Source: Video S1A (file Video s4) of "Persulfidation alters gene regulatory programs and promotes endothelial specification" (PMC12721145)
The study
The authors grow human induced pluripotent stem cells (iPSCs) without feeders on Matrigel, keep them pluripotent or direct them to mesoderm, and add the polysulfide donor Na2S3 (1, 5 or 10 µmol/L, renewed every 24 h) or solvent. They then examine persulfidation, transcription and cell behaviour.

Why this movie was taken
It belongs to the live cell-cycle monitoring of undifferentiated iPSCs. Cells carry lentiviral FUCCI reporters: mCherry-hCdt1 (red, nuclei in G1) and mAG-hGeminin (green, nuclei in S/G2/M); nuclei with both look yellow. Fluorescence is overlaid on a grey transmitted-light image from an IncuCyte. Single panel, one field of 1.75 x 1.29 mm; scale bar 400 µm. Images every 4 h, with a printed clock from 0 to 2 days. The file does not say whether this well received solvent or Na2S3, or which iPSC line it is.

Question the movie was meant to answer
How do iPSC number and the distribution of cell-cycle phases behave over 48 h in this condition, for comparison between solvent and donor?

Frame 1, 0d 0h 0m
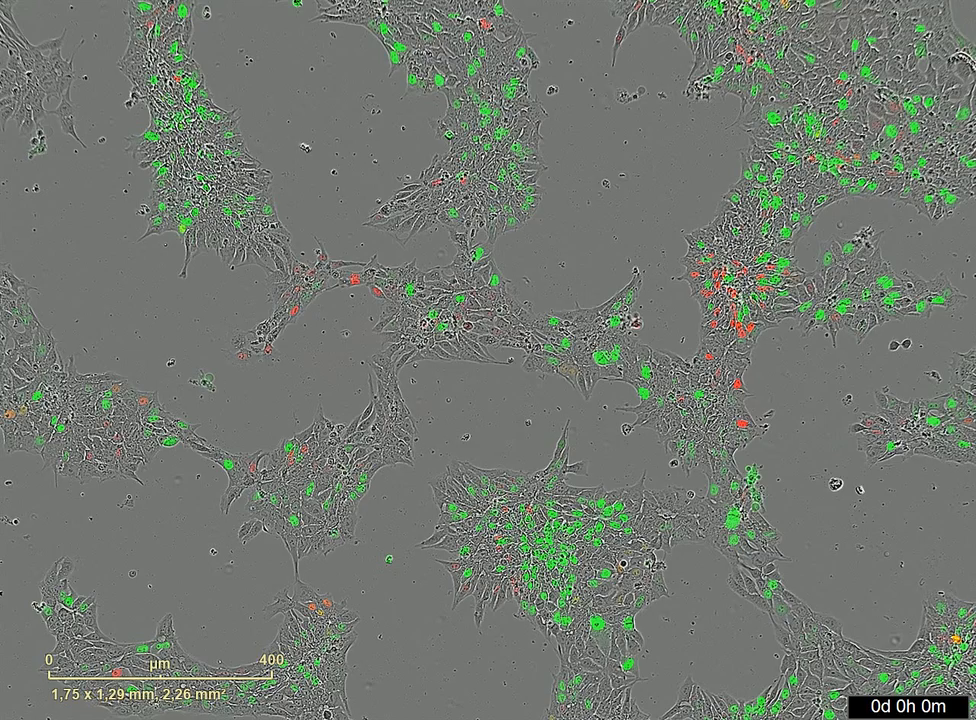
These human iPSCs grow on Matrigel as adherent sheets joined by cell-cell contacts, and FUCCI reports each cell's cycle stage through regulated proteolysis. In G1, APC/C-Cdh1 destroys the geminin reporter while hCdt1 accumulates; at S-phase entry, SCF-Skp2 clears hCdt1 and geminin builds up until mitotic exit. Pluripotent cells are known for a short G1, so an unsynchronised population should be mostly geminin-positive. One caution is that native geminin persists through G1 in mouse pluripotent cells (PMC3083515); whether that happens here is unknown. The experiment asks whether Na2S3, which can convert protein cysteine thiols to persulfides, alters proliferation or this phase balance; this well's treatment is unknown.

At the start, the cells form a branching network of islands covering about half the field, with bare matrix between them, so they have room to expand. Protrusions at the island edges show cells gripping and probably exploring the matrix. Geminin-positive nuclei outnumber hCdt1-positive ones about five to one, and few carry both reporters, as expected for cycling iPSCs. The hCdt1 nuclei are uneven, with a striking cluster in one dense island: it could be a local G1 population, but a clone expressing the lentiviral reporter strongly is just as plausible. Many cells show neither reporter, probably through weak expression or silencing; early G1 should add little, because hESCs with mCherry-hCdt1 are dark for under 10 min after division (PMC6782112). Labelled nuclei therefore undercount the population. The few rounded bodies off the sheets are probably dead or detached cells.

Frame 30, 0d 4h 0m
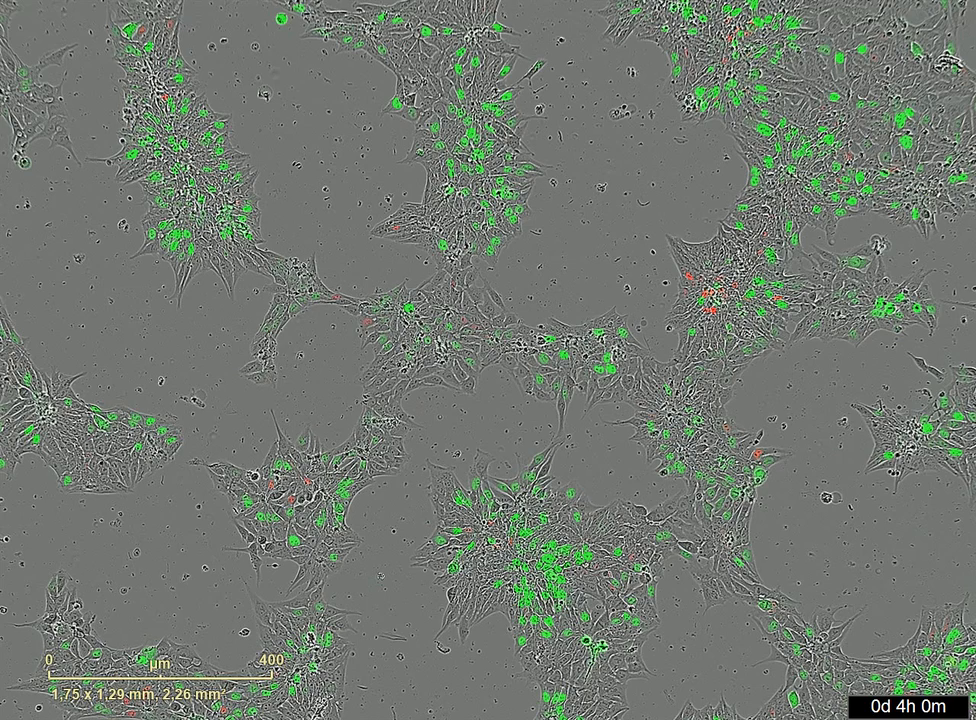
The iPSC population shifts further away from G1: hCdt1-positive nuclei fall to roughly a third across the field, from about 60 to 20, and the bright cluster shrinks from about two dozen nuclei to eight. Detected geminin-positive nuclei rise by a similar number, from about 295 to 350, with some of that gain inside the cluster. The likely cause is SCF-Skp2 clearing hCdt1 as cells enter S phase. In a steady, unsynchronised population, newly divided cells should replace those leaving G1, so this net fall hints at partial synchrony. A companion well that looks undifferentiated too (Video s5) loses hCdt1 nuclei in the same interval, about 80 to 30, so the cause is probably shared, such as a medium change or plate handling just before imaging, rather than special to this clone or well. The red background is also slightly higher at 0 h in both wells, so detection may exaggerate the fall. The cluster's fading argues against constant strong expression alone, though a bright clone passing through G1 remains possible.

The islands also remodel. Cells elongate and point toward dense foci, edges become more concave between tapered tips, and a thin bridge between two islands on the left parts. Actomyosin tension pulling through cell-cell junctions probably drives this, rather than growth; covered area gains only slightly, from about 48 to 52%.

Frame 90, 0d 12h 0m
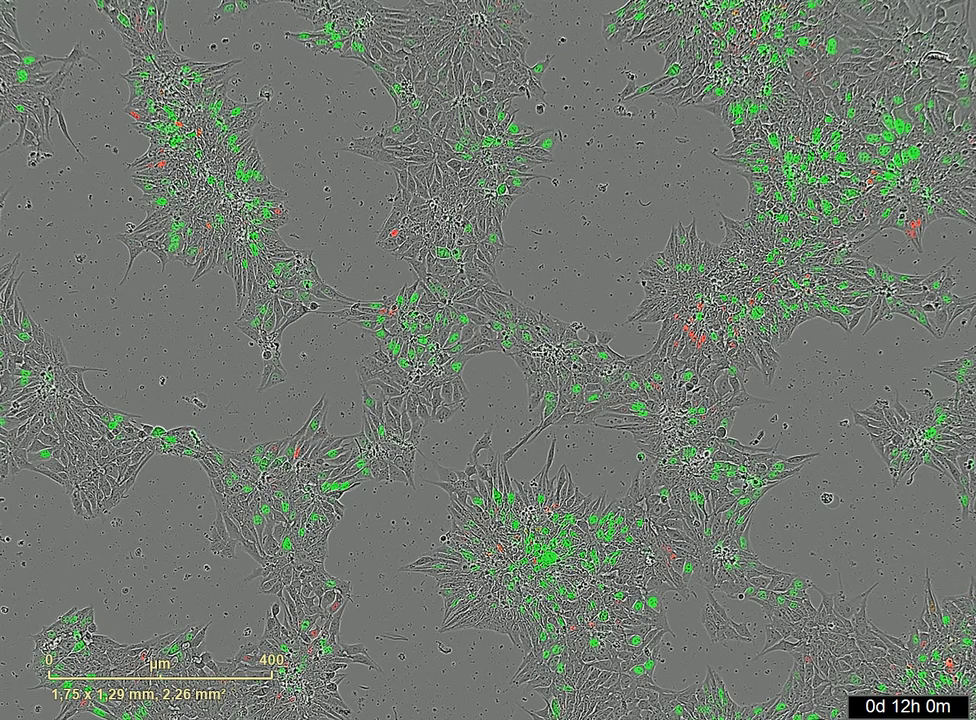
The iPSCs keep cycling while neighbouring islands knit together. Two islands at the left that stood apart at 4 h are joined by a narrow bridge, with geminin-positive nuclei within it by 12 h. Near the dense island with the hCdt1 cluster, cells close much of the cleft below the upper-right sheet. Covered area grows from about 52 to 60%. Spreading and migration probably make these contacts, with adhesion and tension pulling the cells together; division probably adds cells, but its share cannot be separated.

S/G2/M cells still dominate, while hCdt1-positive cells recover from about 20 to 40 across several islands, as expected when daughters enter G1. The cluster regrows from about eight nuclei to fourteen. The companion well (Video s5) also recovers by 12 h, so a loosely shared timing remains possible alongside a strongly expressing clone or a locally longer G1. In the upper-middle island, fewer nuclei show geminin, about 20 against 40, without a matching hCdt1 rise. Cells there may have divided and carry too little hCdt1 reporter to show G1, though movement or altered detection could contribute.

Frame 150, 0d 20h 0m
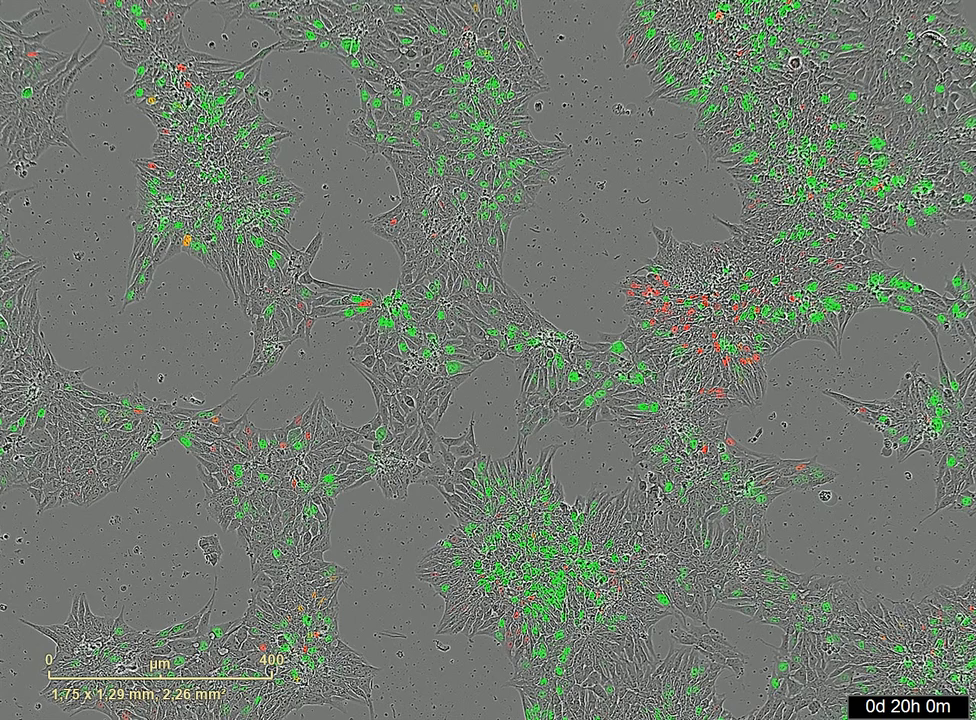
The iPSCs move toward G1, most visibly in the dense right-hand island. Its hCdt1-positive nuclei rise from roughly a dozen to nearly forty, spreading from the original cluster toward the island's margins. Elsewhere they also about double, from 25 to 46, although geminin-positive cells still dominate everywhere else. The island's fading by 4 h and return by 16-20 h would fit related cells cycling partly together, since sister hESCs tend to share G1 lengths (PMC6782112), and a clone expressing the reporter strongly would make this especially visible. The companion well (Video s5) more than doubles its hCdt1 nuclei over the same hours, however, so a shared cause such as time since feeding probably contributes. Crowding could also lengthen G1, but the equally dense lower island stays mostly geminin-positive, so density alone explains it poorly.

In the upper-middle island, geminin-positive nuclei become numerous again by 20 h, supporting the earlier idea that cells had divided and are now re-entering S phase, with the hCdt1 reporter probably too weak there to register G1 clearly.

The sheets thicken and become more crowded, consistent with proliferation. At the right, stretched cells now bridge the upper sheet and a formerly separate island, extending the network.

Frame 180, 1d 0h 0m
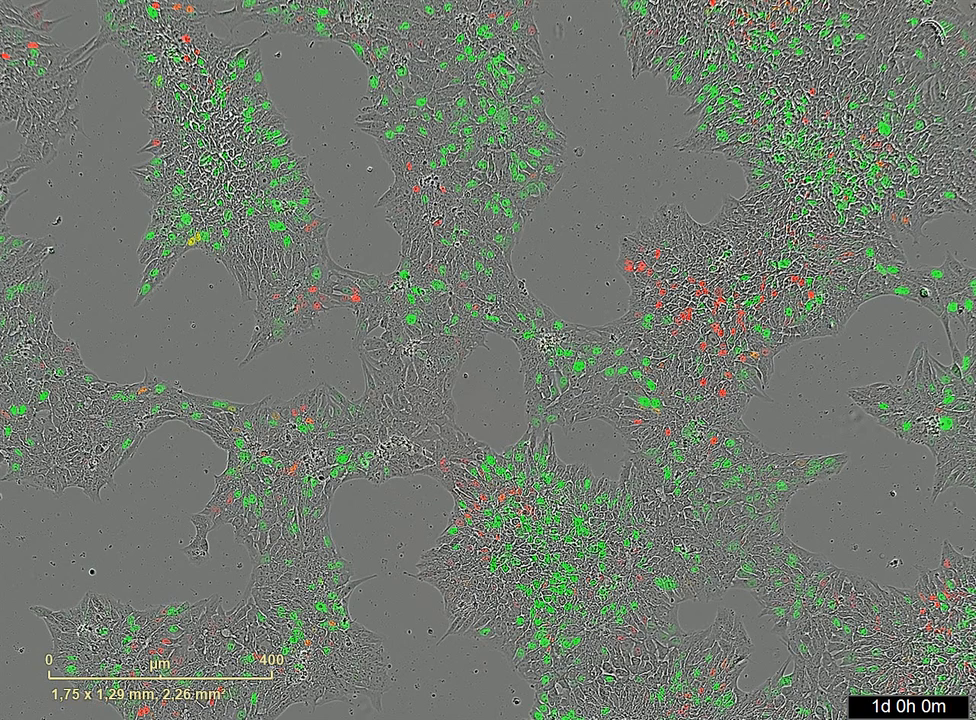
The iPSCs move toward G1 across the field and round off their free edges at the same time. hCdt1-positive nuclei rise from about 83 to 123; the right-hand cluster stays level, so the gain lies elsewhere, including new groups on the upper-left flank of the lower island and in the lower-right sheet. Geminin-positive cells still dominate and also increase. The companion well (Video s5) gains hCdt1 nuclei in step, about 114 to 162, so a shared trigger explains the rise better than separate clones. Crowding also fits less well, because the lower island's packed core remains mostly geminin-positive. A slightly raised red background in both wells means detection could exaggerate the gain.

Many borders change from spiky to smooth, inward-curving arcs, again in both wells, while covered area hardly changes. Other human pluripotent colonies are held by a contractile actin fence at their edge (PMC6802214), so cells here have probably withdrawn protrusions and let junctional tension straighten the rim. Loose debris drops to less than half, which points to the scheduled 24 h renewal just before this frame; cooling, handling or fresh medium may have prompted the reshaping. Across the gap left of the dense lower island, thin processes now reach toward each other but have not joined.

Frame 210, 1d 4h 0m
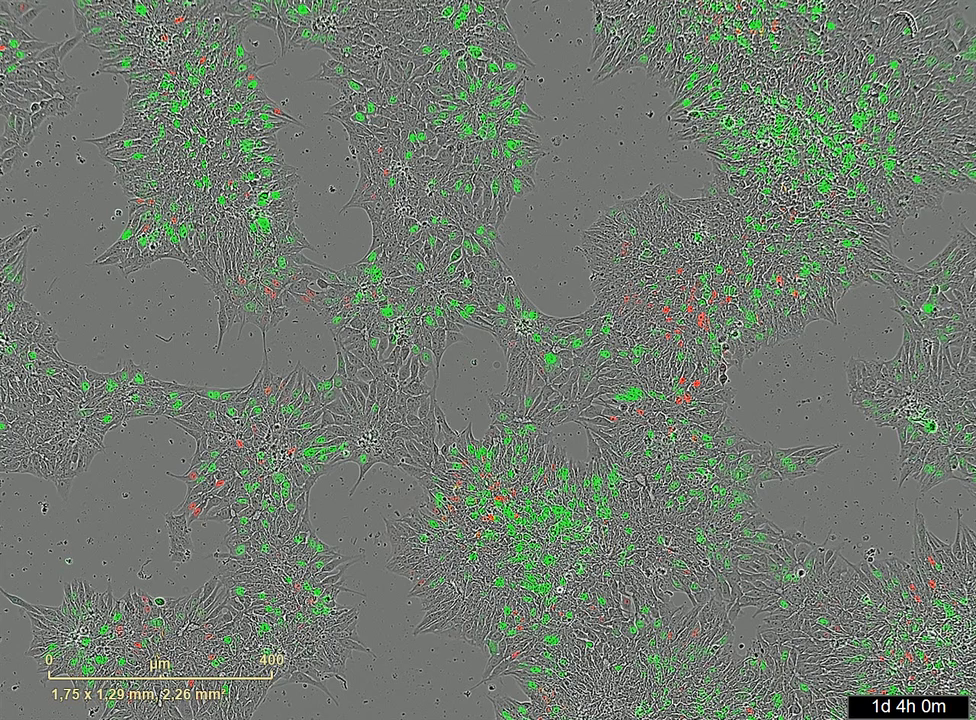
The iPSCs leave G1 on balance and become protrusive again. The right-hand island's hCdt1-positive cells thin to perhaps two-thirds of their number, while geminin-positive nuclei in and around it roughly double, as expected if SCF-Skp2 clears hCdt1 at S-phase entry. Across the field, hCdt1 nuclei fall from about 123 to 94 and geminin-positive nuclei rise from about 540 to 660, becoming more conspicuous in the upper-right and upper-left sheets. The smaller G1 groups in the lower island and lower-right sheet largely persist.

Sheet edges turn spiky again, and cells elongate radially around dense foci, so the smooth arcs at 1d 0h were a transient state rather than progressive maturation. Covered area grows from about 68 to 75%. Both the hCdt1 fall and the return of spikes resemble the change between 0 h and 4 h, and both occur at the same clock times in the companion well (Video s5). A shared external cause is therefore favoured over a clone that happens to enter S phase now: cells may recover from renewal or handling, or fresh nutrients and growth factors may promote S-phase entry. Detection may contribute, because the red background falls slightly as well.

Left of the dense lower island, the facing processes still have not joined.

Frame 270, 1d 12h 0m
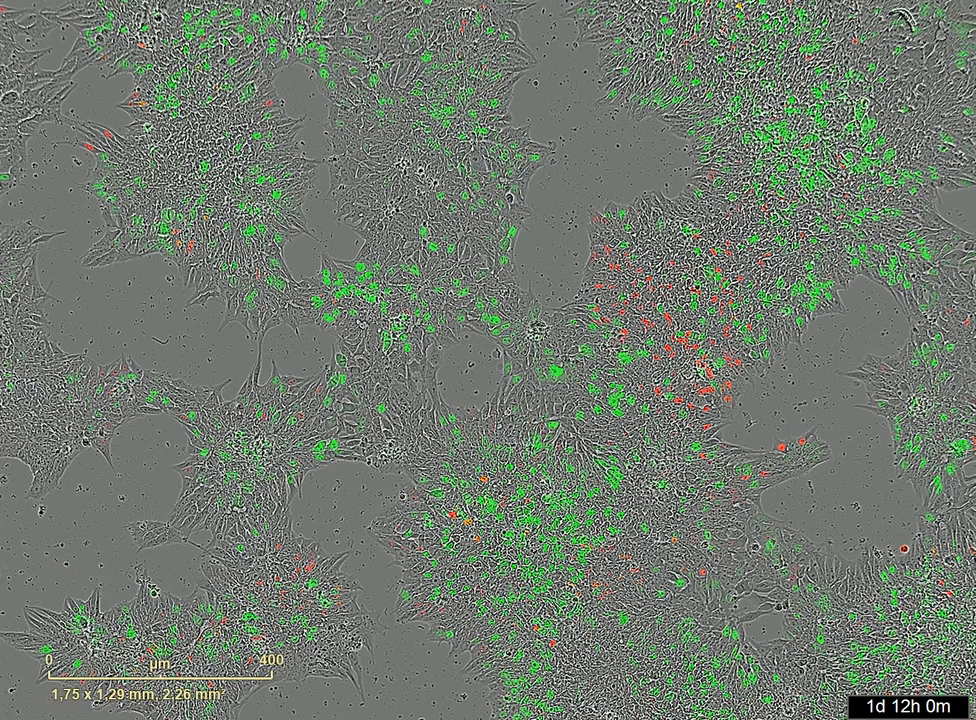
The iPSCs of the right-hand island return to G1: their hCdt1-positive nuclei recover by 1d 8h and by 1d 12h number several dozen, filling much of the island, while geminin-positive cells crowd its borders. The fall at 1d 4h was therefore brief. The two low points, 4h and 1d 4h, lie about 24 h apart, closer to daily feeding than to a 16-20 h cycle, but a persistent clone with recurring G1 waves still fits. The lower-right G1 group instead shrinks as geminin-positive cells multiply there, so phase shifts remain local. A few nuclei carrying both reporters, mainly in the lower and upper-left islands, probably mark cells crossing G1/S.

The sheets also close gaps. Between the upper-right sheet and its right-hand neighbour, cells pinch off a small hole by 1d 8h and seal it by 1d 12h; above the dense lower island, they fill a small bay. Spreading, junctional tension and division probably all contribute. Outer edges stay spiky, so tight packing and protrusion coexist.

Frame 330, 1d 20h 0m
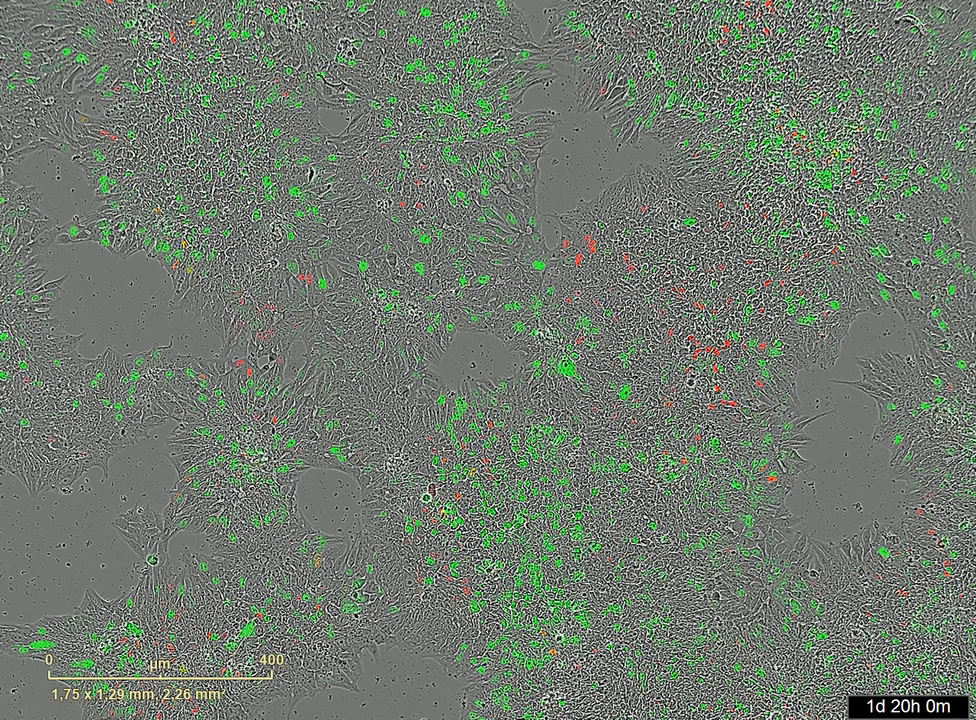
The iPSC islands fuse into a nearly continuous sheet, raising coverage from about 80 to 90%. Left of the dense lower island, cells finally join across the gap, first in narrow contacts and then broadly, leaving a rounded hole with a smooth rim. The upper-left and upper-middle sheets also merge around a small remnant, and cells fill much of the right-hand bay. Fringes of elongated cells point into some gaps, suggesting crawling; the smooth rim suggests junctional actomyosin tension. Division probably supplies cells for the denser packing.

The right-hand hCdt1 group stays strong at 1d 16h, then thins by about a third by 1d 20h. The whole field does the same, from about 150 to 115 hCdt1 nuclei, and the companion well (Video s5) falls from about 185 to 155. The decline is therefore not peculiar to one clone, and it comes well after the last evident renewal, so the act of feeding does not explain it directly. Cells partly aligned by the renewal could now be leaving G1 together, but geminin does not rise to match, so weaker detection in the crowded layer may contribute. In the upper-right sheet, hCdt1 nuclei roughly double while geminin-positive nuclei stay about as numerous but dimmer. Some daughters there have probably entered G1; the dimming is field-wide and may reflect smaller, more crowded nuclei.

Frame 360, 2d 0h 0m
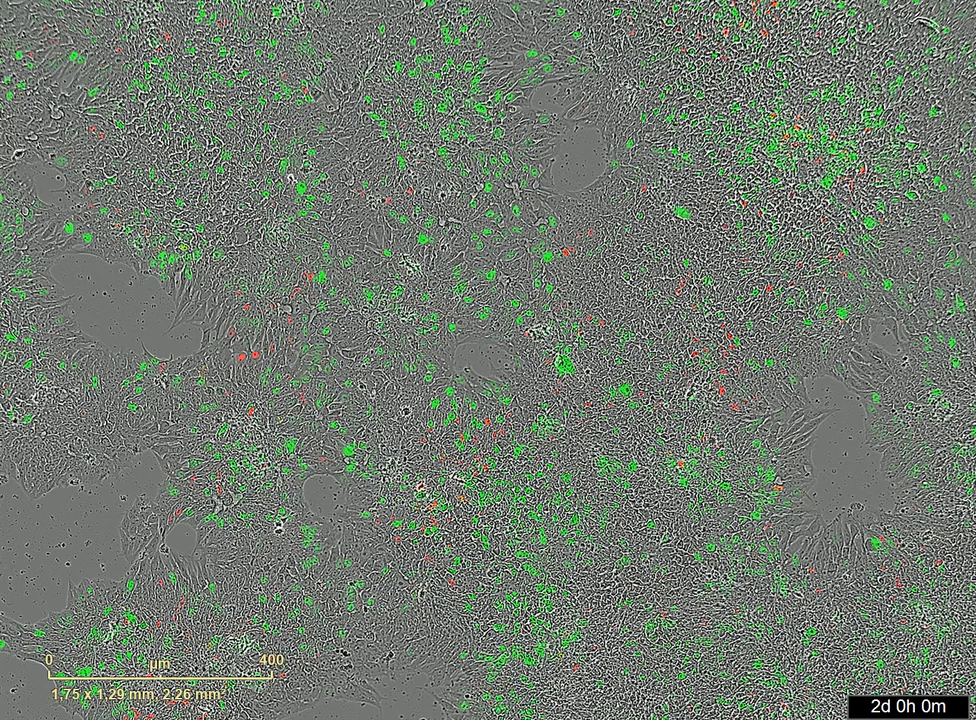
The iPSCs close most of the remaining bare matrix and stay in cycle as they approach confluence. The oval hole left of the dense lower island narrows from roughly 110 to 75 µm while keeping a mostly smooth rim, which fits junctional actomyosin drawing it in. At the central hole, flattened cells spread thinly over the matrix, pointing to crawling instead. At the right, cells cross the gap and isolate a small upper remnant. The sheet stays tightly packed while covering more area, so division probably supplies cells alongside spreading.

The right-hand hCdt1 group thins further, with a few more faint geminin-positive nuclei around it, modestly supporting S-phase entry over lost detection alone. The lower island's upper-left flank gains hCdt1-positive cells, so G1 remains local and shifting. Geminin-positive cells still dominate the labelled population, giving no sign of crowding-induced G1 arrest by 48 h. Without a matched well, this cannot show whether Na2S3 matters.

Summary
These iPSCs combine division, adhesion and movement to turn separate islands into a nearly continuous sheet. FUCCI reads the cycle through proteolysis: hCdt1 accumulates in G1 and is cleared as cells enter S phase, while geminin lasts from S phase until mitotic exit. Islands and branches covering about half the field at 0h draw together around dense foci by 4-12h, bridge and thicken by 1d 0h (about 68%), fuse broadly by 1d 20h, and cover about 94% by 2d 0h. Spreading closes gaps, probably helped by junctional tension, and the sheet packs more tightly as it expands, so proliferation almost certainly contributes.

Geminin-positive cells dominate the labelled population throughout, as known for pluripotent cells with a short G1. hCdt1-positive nuclei remain a patchy minority whose share moves field-wide: about 17% of labelled nuclei at 0h, 6% at 4h, 19% at 1d 0h, 13% at 1d 4h, 16% at 1d 16h and 11% at 2d 0h. The right-hand group follows a similar course in its own numbers, while smaller G1 groups come and go elsewhere.

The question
The movie answers this partly. In this well, iPSC number almost certainly rises: detected labelled nuclei increase two- to threefold over 48 h, depending on the detection limit, while coverage doubles. This is not a growth rate for the population, since many cells are reporter-dark, crowded nuclei merge or dim, individual divisions are not tracked at 4 h intervals, and cells can cross the field's borders. S/G2/M predominates among labelled cells in every frame, with G1 waves but no sustained shift toward G1 near confluence. Exact phase fractions need better segmentation, and unlabelled cells could bias them. The comparison between solvent and Na2S3 is not answered. A companion well with similar islands (Video s5) also gains labelled nuclei about two- to threefold and stays mostly geminin-positive, but neither well's treatment is stated.

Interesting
1. hCdt1-positive cells fall between 0h and 4h, recover by 1d 0h, fall again by 1d 4h and recover by 1d 16h, and the companion well does the same at the same times. A shared trigger, probably medium renewal or plate handling, may partly align the cells or briefly alter hCdt1 or its detection. The rhythm is clear, its cause uncertain. The right-hand island's brightness still suggests related cells or strong reporter expression. Imaging every 10-15 minutes with staggered feeding, mock handling, EdU and lineage barcodes would separate these.

2. Free edges are relatively smooth at 0h, spiky from 4h to 20h, smooth again at 1d 0h and spiky by 1d 4h, in both wells. Debris is sparse at 0h and 1d 0h, as expected just after a medium change, so renewal or handling probably shifts the balance between protrusion and contractility for a few hours. I am confident of the change and moderately sure of its link to renewal. Staggered feeding, mock handling and live actin and myosin reporters would test it. Smooth hole rims at 2d 0h may have a separate cause, since shrinking holes can smooth their own rims.

3. Cells point radially toward dense, granular foci in several islands, especially at 12h and 1d 12h. These may be contractile centres or sites where crowded cells pile up or die. The pattern is clear, its meaning a guess. Traction microscopy, myosin inhibition, confocal sections and caspase staining would distinguish these.

